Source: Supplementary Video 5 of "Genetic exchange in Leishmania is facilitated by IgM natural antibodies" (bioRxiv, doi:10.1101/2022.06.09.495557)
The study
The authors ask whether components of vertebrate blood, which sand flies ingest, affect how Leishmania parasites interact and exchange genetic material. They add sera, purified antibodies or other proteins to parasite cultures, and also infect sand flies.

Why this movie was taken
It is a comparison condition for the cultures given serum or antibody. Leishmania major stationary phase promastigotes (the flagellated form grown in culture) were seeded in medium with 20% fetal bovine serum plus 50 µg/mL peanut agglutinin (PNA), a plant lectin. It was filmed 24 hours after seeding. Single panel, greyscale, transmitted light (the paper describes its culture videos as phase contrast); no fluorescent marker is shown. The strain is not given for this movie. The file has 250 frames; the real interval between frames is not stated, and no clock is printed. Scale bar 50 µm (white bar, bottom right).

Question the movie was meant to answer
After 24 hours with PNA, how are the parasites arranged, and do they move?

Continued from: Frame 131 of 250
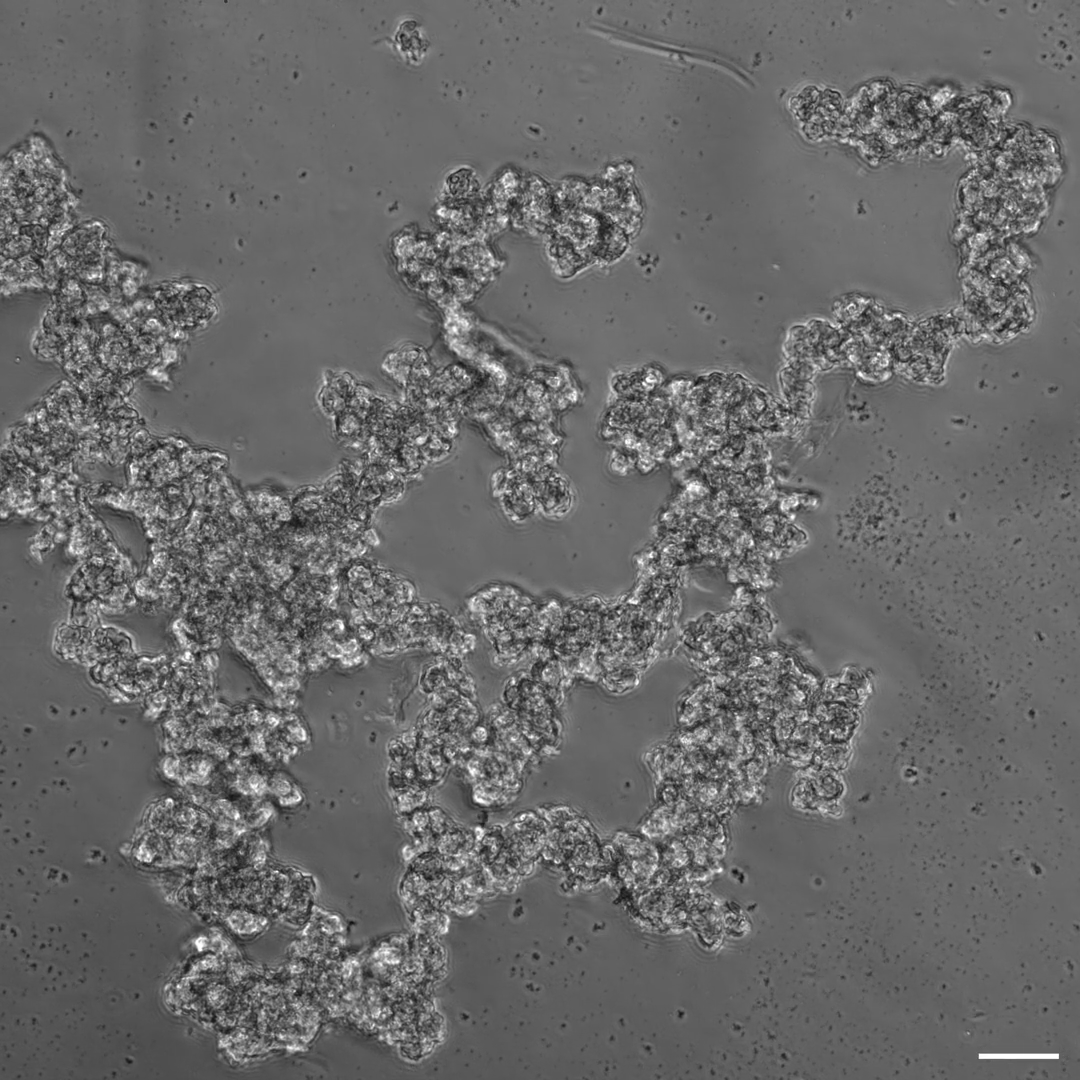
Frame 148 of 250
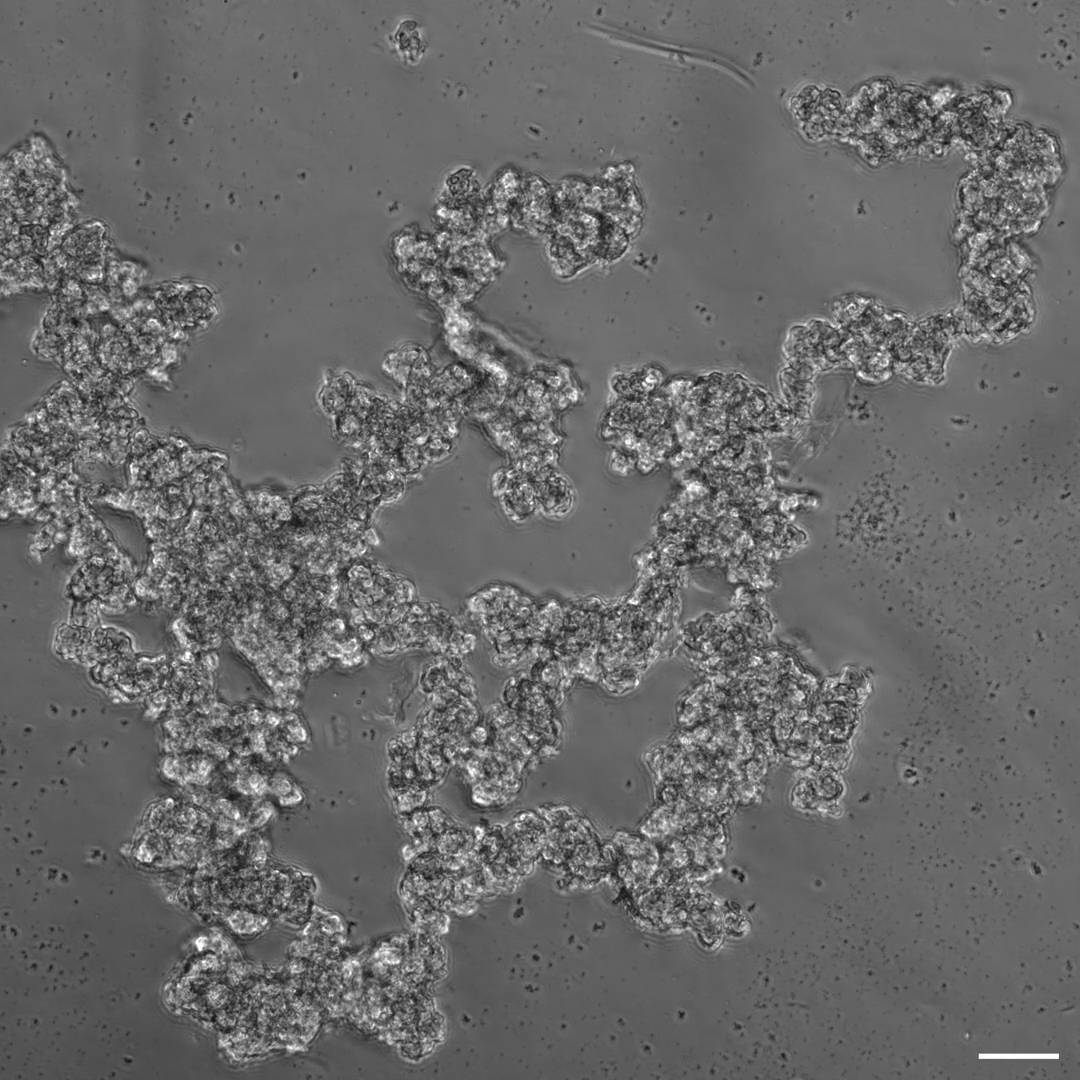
The PNA-bound promastigotes keep their network locked in place. The long thread beside the lower-loop cord now holds its form throughout, still stretched to the edge of the neighbouring clump, so it behaves like something anchored at both ends rather than a freely beating flagellum.

A dark body under 10 µm long, lodged in the narrow gap between a hanging lobe and the cord below, shifts abruptly between frames 136 and 137. It draws back from the lobe and settles about 2 µm nearer the cord, where it remains. Both clumps stay put. It may be a weakly held cell or debris that lost its hold on one side; nothing shows which.

Unbound promastigotes go on swimming beyond the lowest outer lobe, where two slender cells travel on separate paths. Beating inside the cords remains unresolved.

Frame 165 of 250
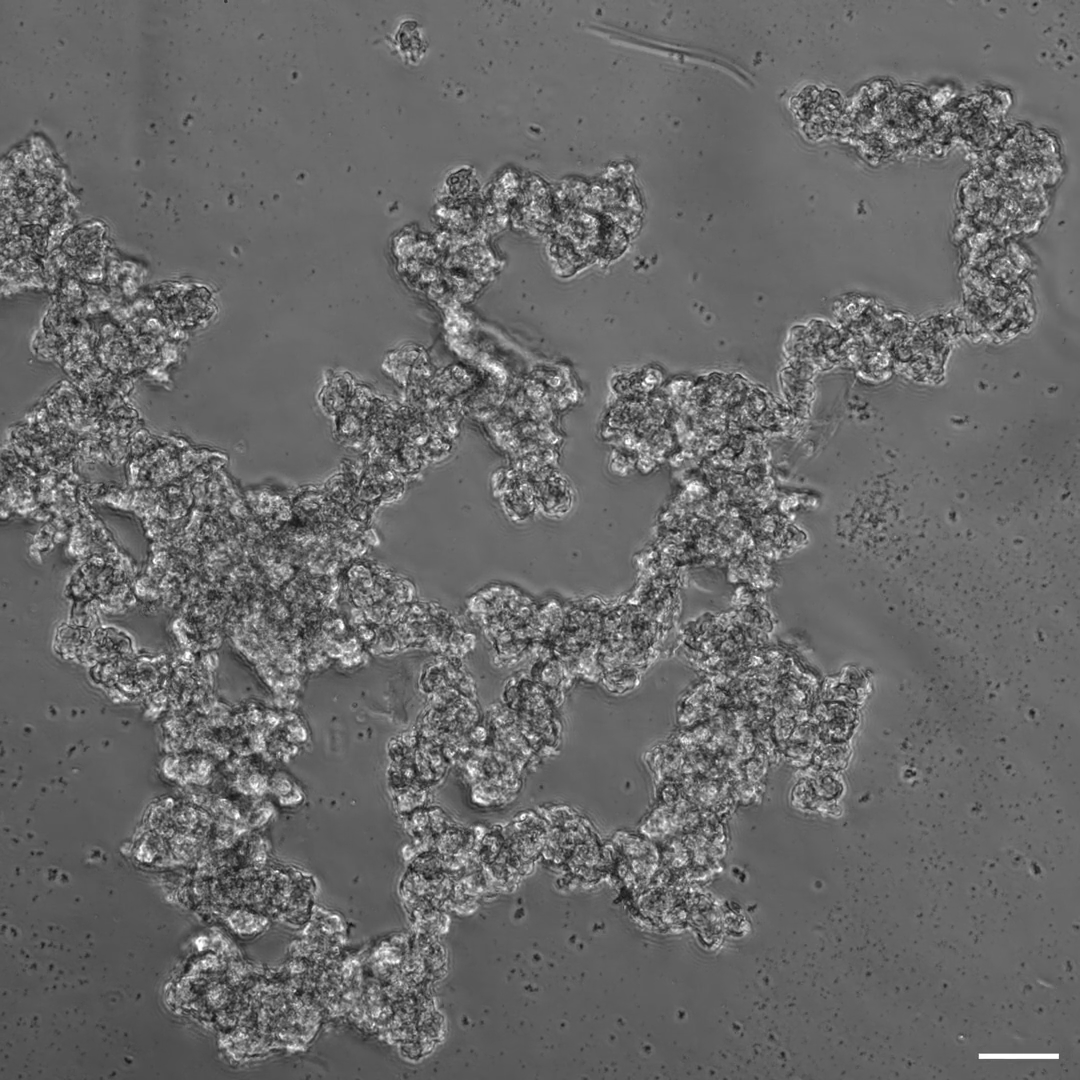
The PNA-bound promastigotes keep the same network, and the clearest change at its edge is a sudden one. The thread stretched from the lower-loop cord to the neighbouring clump lets go at about frame 151, leaving a short curved stub, and the strand on its other side reaches out into the medium again. The clumps at both ends do not follow. A one-step change suits a bond that breaks or slips better than a steady flagellar beat, but what broke it is not visible, and a shift of focus could contribute.

The dark body that had settled on the cord below the hanging lobe also fades from view. The hair-like strands at the neck of the long arm keep nearly the same fan.

A free promastigote swims away from the loose particle group beside the upper clump, and others move beyond the lowest outer lobe. None visibly joins or leaves the cords, which show no collective movement.

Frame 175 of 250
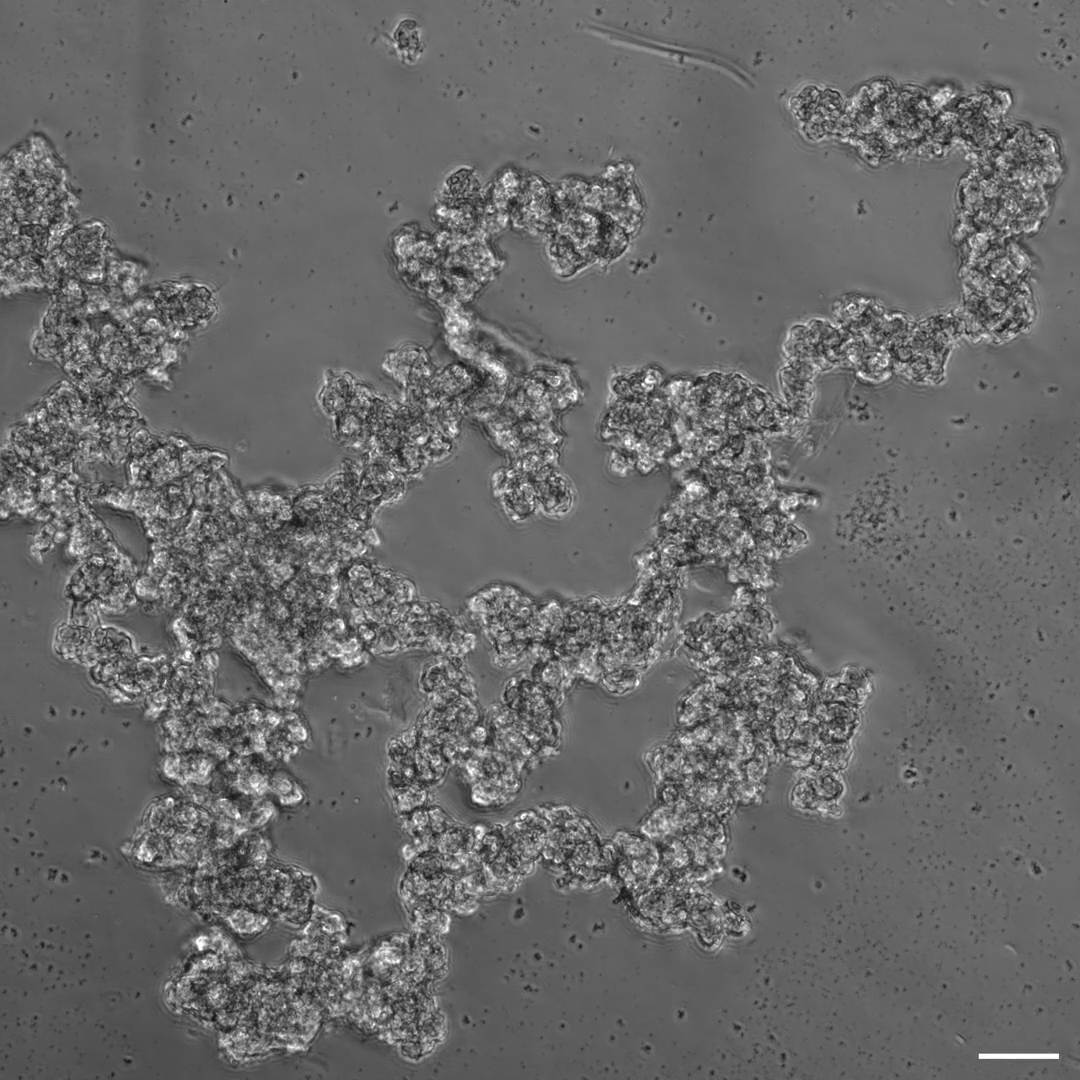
The PNA-bound promastigotes still hold the same network, and even the thin neck and free-ended arm stay in place, so the lectin-bonded mass resists whatever force its cells produce. The detached small clump is less firmly fixed: it turns by about 5° and shifts by about 1.5 µm, and a slender process at its side changes direction. A cell or flagellum held at one end could rock it, although passing flow is not excluded.

The hair-like strands at the neck vary only slightly, close to frame-to-frame variation. Short spikes are also visible at the edge of an upper clump; their thinness would suit flagella, but no beat can be followed.

A free promastigote again curves through the bay beside the upper clump, and others swim beyond the lowest outer lobe, so an unbound motile minority persists. No promastigote visibly joins or leaves the network, and beating inside the cords remains unresolved.

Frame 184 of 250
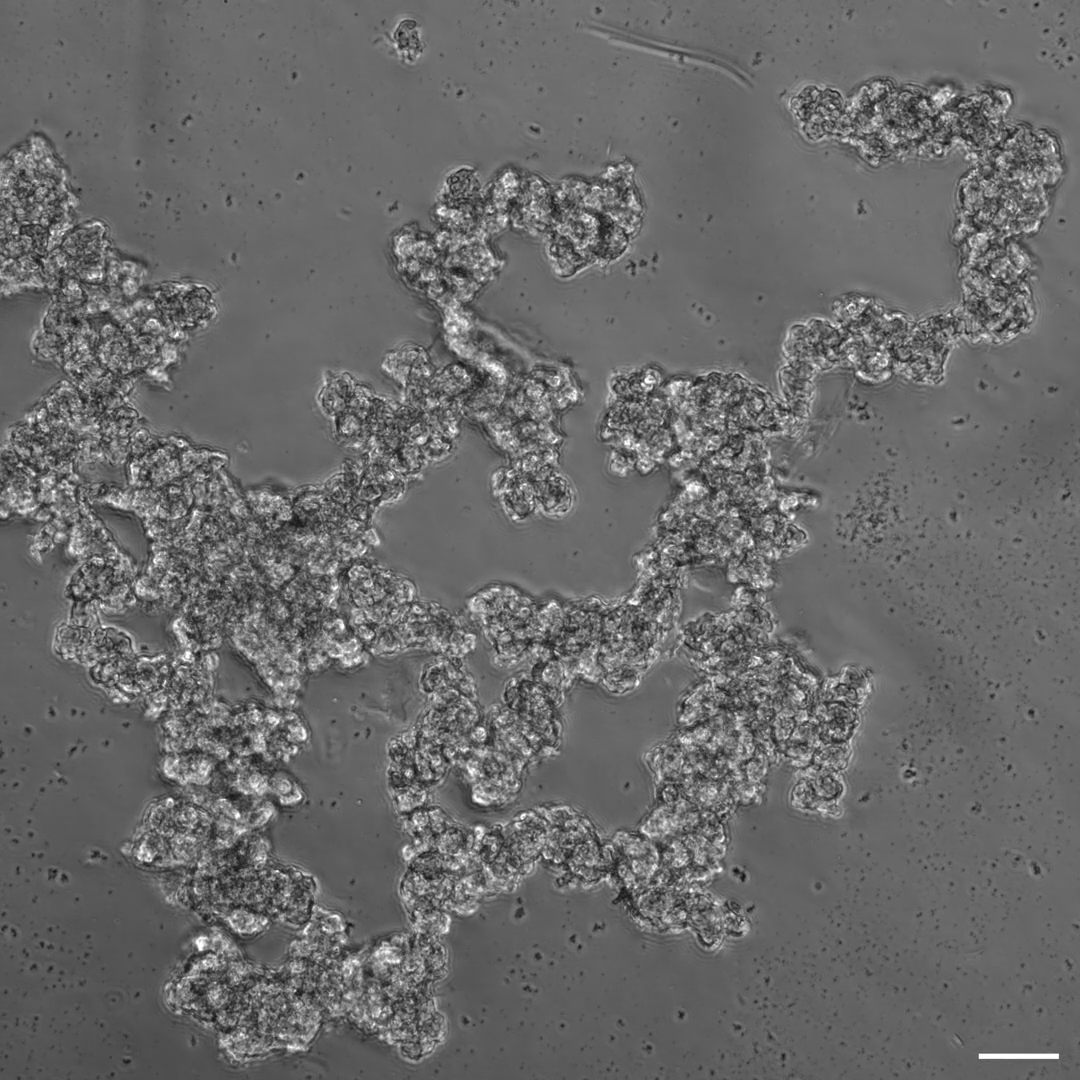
The PNA-bound promastigotes remain locked in the same network: the thin neck and free-ended arm keep their places, and the detached small clump is also still, so any beating inside the lectin-bonded mass moves nothing large.

The short spikes at the edge of the upper clump persist with slightly different outlines. That favours something anchored, perhaps flagella held at the base or stuck threads, though no beat can be followed. The strands at the neck of the long arm keep their fan.

Swimming promastigotes can be followed in the open medium. From about frame 178 one moves away from the outer flank of the upper clump at roughly 4–5 µm per frame. Another passes through the loose particle group on the other side of that clump, coming close to several particles without visibly sticking, and others swim beyond the lowest outer lobe. The first may have left the clump or simply passed it out of focus, because its origin is not visible.

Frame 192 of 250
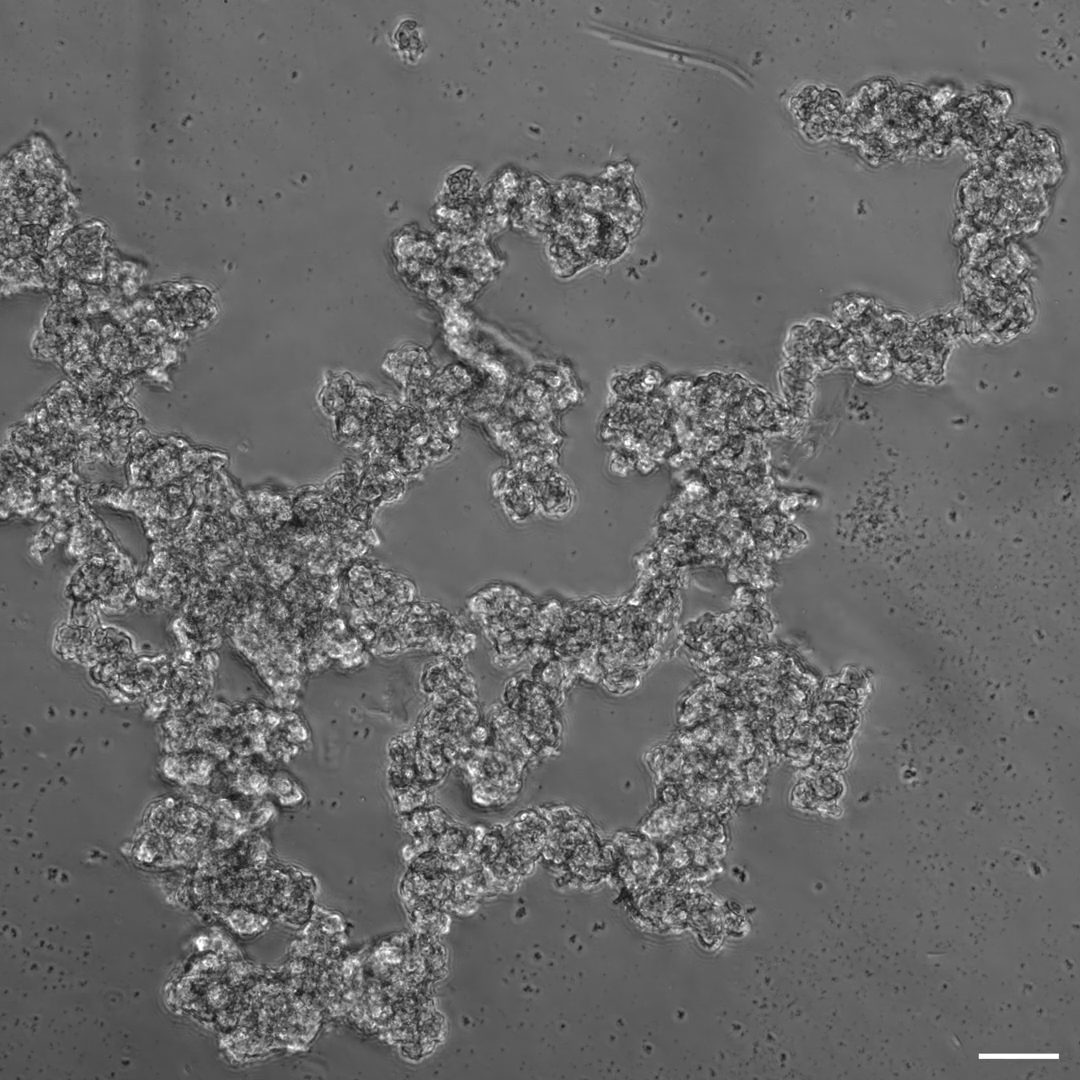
The PNA-bound promastigotes show no visible rearrangement: the cords, the thin neck and the free-ended arm all stay in place, and the detached small clump rocks by less than about 1 µm. The lectin-bonded mass is still mechanically stable, but this cannot separate restrained beating from stopped flagella. The strands at the neck and the spikes on the upper clump change only faintly.

The unbound cells contrast sharply with it. The swimmer that moved off from the flank of the upper clump continues in a smooth line into open medium, passing close to a resting particle without stopping. A second leaves the particle group on the other side of the clump along a curved path, and a third, about 10 µm long, crosses the medium beyond the lowest outer lobe. Their steady, differently directed paths rule out a common current, so the culture contains live promastigotes that the lectin has not captured.

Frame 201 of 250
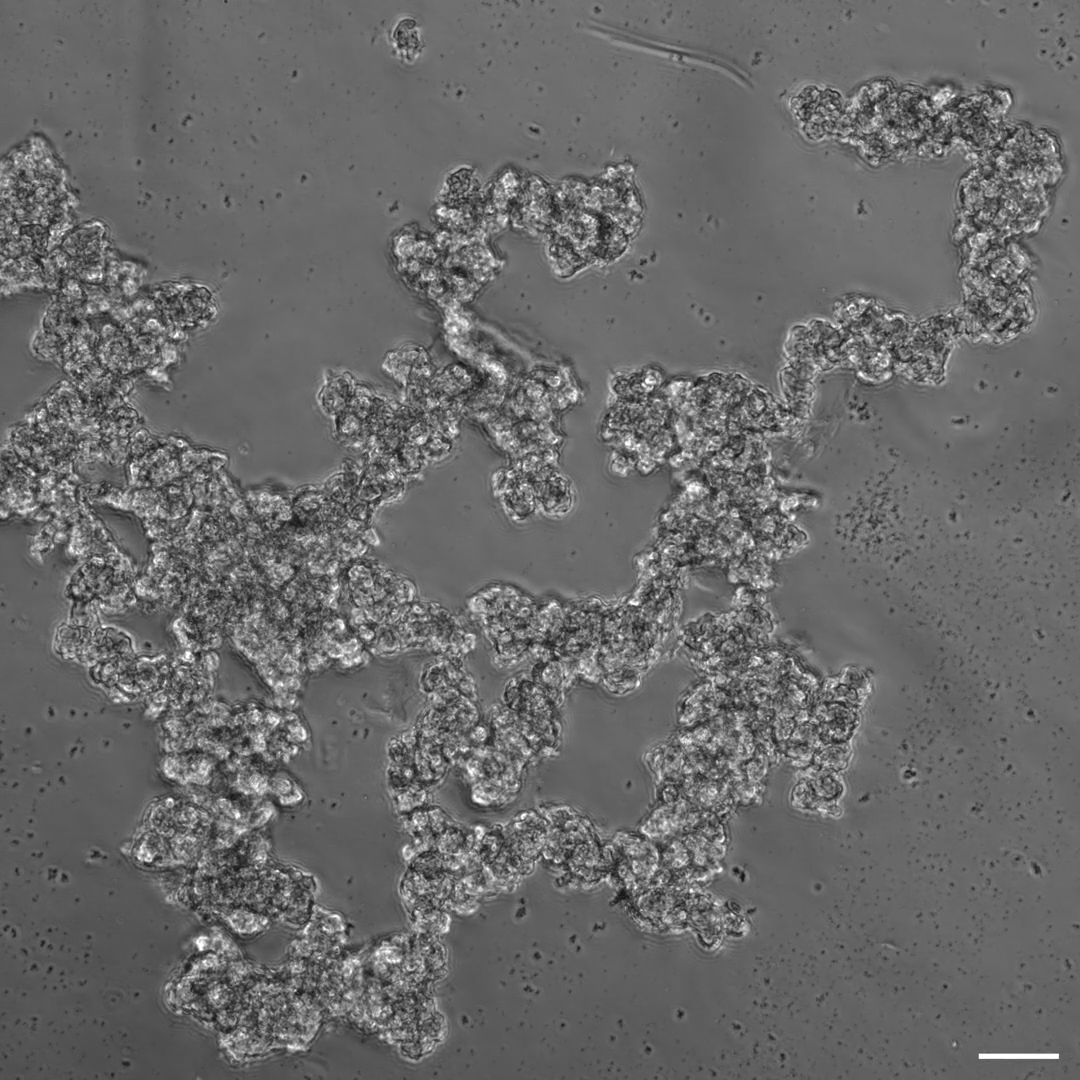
The PNA-bound promastigotes again keep their cords, thin neck and free-ended arm in place, so the lectin-held mass still shows no net movement. The detached small clump shifts by about 1.4 µm, once more the most mobile of the bound groups. The strands at the neck return to much the same fan, which does not establish flagellar beating.

The fine spikes at the edge of the upper clump are less distinct by the end, although the clump itself has not moved visibly. A tethered flagellum or thread may have bent out of focus, or a weakly held object may have left.

Three unbound promastigotes can be followed at once: one crossing the open medium beyond the upper clump, one curving through the bay on its other side, and one travelling toward the lowest outer lobe. They move independently at a few micrometres per frame, and none visibly joins the network.

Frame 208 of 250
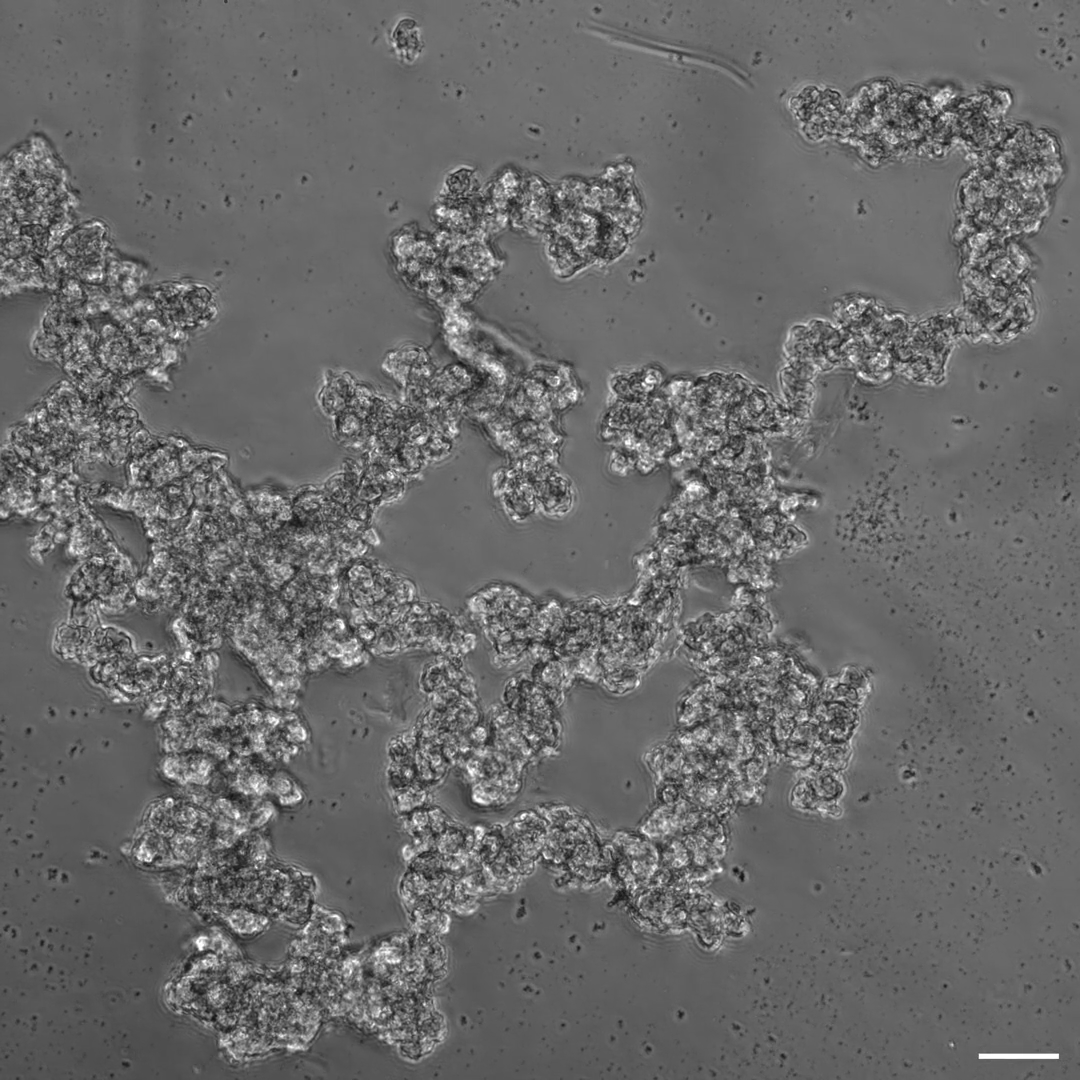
The PNA-bound promastigotes keep their network unchanged: the neck, the free-ended arm and the detached small clump all hold position. This adds no sign of net force from the packed cells, and still does not tell restrained beating from stopped flagella.

The thread beside the lower-loop cord reaches toward the neighbouring clump at the start, then loses its outer part and ends as a shorter, more curved stub, while the clumps stay still. It could be a flagellum or tethered cell bending, a secreted filament slipping free, or the end leaving focus. The fan at the neck shows only faint differences.

Free promastigotes continue along the paths they were already following: one across the open medium beyond the upper clump, one through the bay, and one toward the lowest outer lobe. Their persistence along smooth paths identifies swimming rather than drifting debris, and none visibly joins the network.

